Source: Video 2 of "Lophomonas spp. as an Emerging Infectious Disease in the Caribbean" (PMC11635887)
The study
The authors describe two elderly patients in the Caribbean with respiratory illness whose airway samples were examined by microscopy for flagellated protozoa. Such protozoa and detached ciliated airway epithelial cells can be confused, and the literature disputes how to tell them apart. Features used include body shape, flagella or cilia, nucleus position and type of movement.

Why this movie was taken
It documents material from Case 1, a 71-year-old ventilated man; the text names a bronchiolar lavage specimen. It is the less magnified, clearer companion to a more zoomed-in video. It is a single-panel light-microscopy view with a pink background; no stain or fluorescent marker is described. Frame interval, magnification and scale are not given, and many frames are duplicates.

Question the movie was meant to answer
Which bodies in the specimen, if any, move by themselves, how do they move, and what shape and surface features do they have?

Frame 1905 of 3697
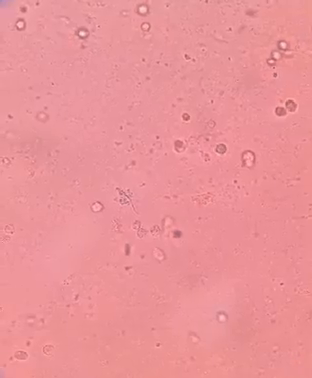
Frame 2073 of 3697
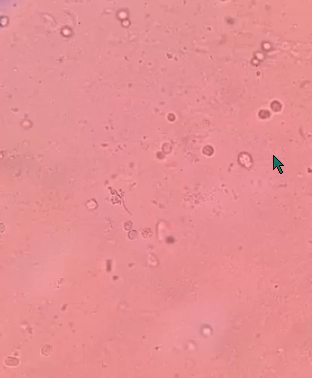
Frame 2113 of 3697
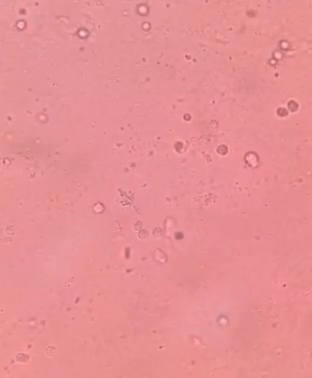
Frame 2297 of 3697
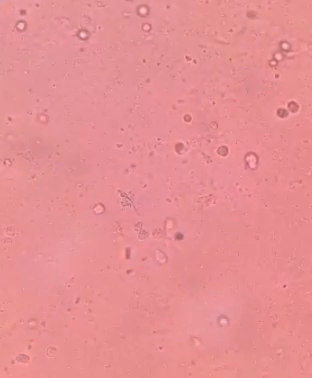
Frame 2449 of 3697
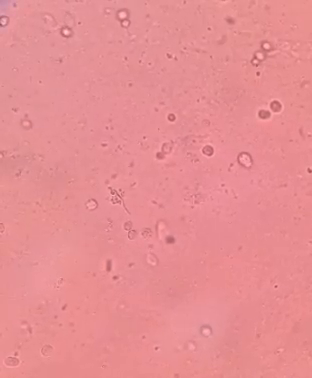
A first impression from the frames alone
One cell rocks in place at a steady period and amplitude while no other body in the field does. The notes record swings of about 25 degrees, roughly every 12 frames, about fifteen per pass, with the inner lobes turning with the rim and no visible decay or full spin. A reversing whole-body oscillation in one cell among dozens of passive ones needs an internal motor and probably a restraint such as mucus, the slide surface or a stalk. Weak cilia on one face of a held fragment, or a tethered flagellate, both fit. If playback is near ordinary video rate, the rocking is slower than normal ciliary beating. It could then be a body-level response, a failing low-ATP beat, or an alias of a faster beat. No appendage is resolved, so this cannot name the organism.

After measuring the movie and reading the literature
One lavage cell rocks steadily; cause unresolved
In one short looped clip of lung-wash fluid, 1 cell swings back and forth by about 25 degrees about fifteen times without tiring while 10 measured neighbours only drift or turn slowly, which is the "to and fro" motion the authors already reported and does not tell a parasite from a shed ciliated airway cell.

What cannot be settled comes first. Naming the cause needs a known frame rate, resolved appendages and a ciliary label or PCR; none is available. What follows concerns 1 cell in 1 short clip.

Does that cell rock? Yes. The larger dark-rimmed cell beside the round neighbour swings with a semi-amplitude of 12.8 degrees, about 25 in all, in 25 of 25 segments tried. A sinusoid explains 95% of its angle variance, and the amplitude holds through a segment (12.8, 12.3, 13.0 degrees by thirds). None of 10 other measured bodies does this: nine have medians of 0.5-1.3 degrees, and a ring too round to track well has 2.4, with a worst replay of 6.8. Camera shake, flow and compression therefore do not explain it.

The repeats are less than they seem. The movie replays one clip of about 187 file frames around a long paused still, so the segments are one event of about fifteen cycles. Sampling every seventh frame left the period ambiguous, and one alignment favoured 4.47 frames. Video 1, the same cell sampled every sixth frame, leaves only 12.38 file frames. At 60 frames per second that is about 4.8 Hz, an inference; the original camera may have aliased a faster beat.

Other bodies do move. A dark cell slides off a paler one, and several drift as fast as the rocking cell. They lack rhythm, not movement. The lower pole may swing more than the upper rim (13.1 against 9.9 degrees), but the ranges overlap.

A sustained reversing swing implies a motor. Cilia on one face of a loosely held, shed airway cell are the simplest account, at about 60%. Published criteria tie rhythmic appendage motion to ciliated cells and irregular flagellar motion to Lophomonas. Against it, no appendage is visible, and 4.8 Hz is about half the adult ciliary beat in one published series. The tufted Case 2 cell also rocks, over about 10.6 degrees, at an unresolved period and without a passive rotation control. A flagellate remains possible. The failing-beat idea is untested.

The source paper already reports this as "to and fro" motion of Lophomonas, treats it as diagnostic, acknowledges the dispute and had no molecular test. Added here are a period, an amplitude, lack of decay and passive controls for one cell: useful bookkeeping, not a new biological finding.

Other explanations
(a) A flagellated protozoan such as Lophomonas (about 22%): for, the authors' identification and recovery on metronidazole (not specific); against, no flagella resolved, no molecular test, very regular motion, probably small size. (b) Another motor, e.g. an attached organism or a contracting cell (about 15%): for, possibly greater swing of the lower pole and small bodies beside it; against, these bodies appear to be left behind as the cell drifts, and the steady rhythm suits cilia or flagella. (c) Stage shake, oscillating flow, compression or loop artefact (about 3%): against, 10 of 10 other bodies do not oscillate and Video 1 gives the same period at a different zoom and sampling. Decoding aliasing is resolved; aliasing by the original camera is not, so the true beat may be faster. The reader's 'failing low-ATP beat' is untested.

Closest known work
Nearest: PMC11635887 (opened, whole): the same cell, to-and-fro motion reported as Lophomonas; left as new are only a period in file frames, an amplitude, absence of decay and 10 passive controls, for 1 cell. PMC3996290 (opened by passages): rhythmic, synchronous cilia of epithelial cells versus wavy flagella of putative protozoa in lavage, with warning of misidentification; concerns appendages, not body rocking. PMC4077114 (opened): detached ciliary tufts can be confused with protozoa; Lophomonas 20-60 um with irregular flagellar movement. PMC7545929 (opened by passages): nasal ciliary beat 10.1 Hz in children and 9.5 Hz in adults. PMC12179804 (opened by passages): PCR against microscopy for Lophomonas. The critical review by Mewara et al. cited in the source was not found, nor a measured body-rocking trace of one detached airway cell; the search covers titles and abstracts of open papers only, so this is not evidence of absence.

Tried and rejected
Folding all loops with one constant period: loop timing jitters by a frame or two, leaving several aliased peaks. A separate clock offset per loop clumped the samples and favoured a 4.47-frame peak (0.86 against 0.64 for 12.4); this went against the reading and was rejected because Video 1 has power 0.01 near 4.44 frames. Main alone ranks a 16.1-frame alias first, rejected because Video 1 lacks it. Undecoded frames were unavailable. One tracking run returned nothing and was replaced. Swimming was rejected because passive bodies drift as fast. Cilia were sought by phase averaging and local variance and not resolved; no positive control was run, so absence is not evidence. The Case 2 period could not be resolved. No tool calls remained for further tests.

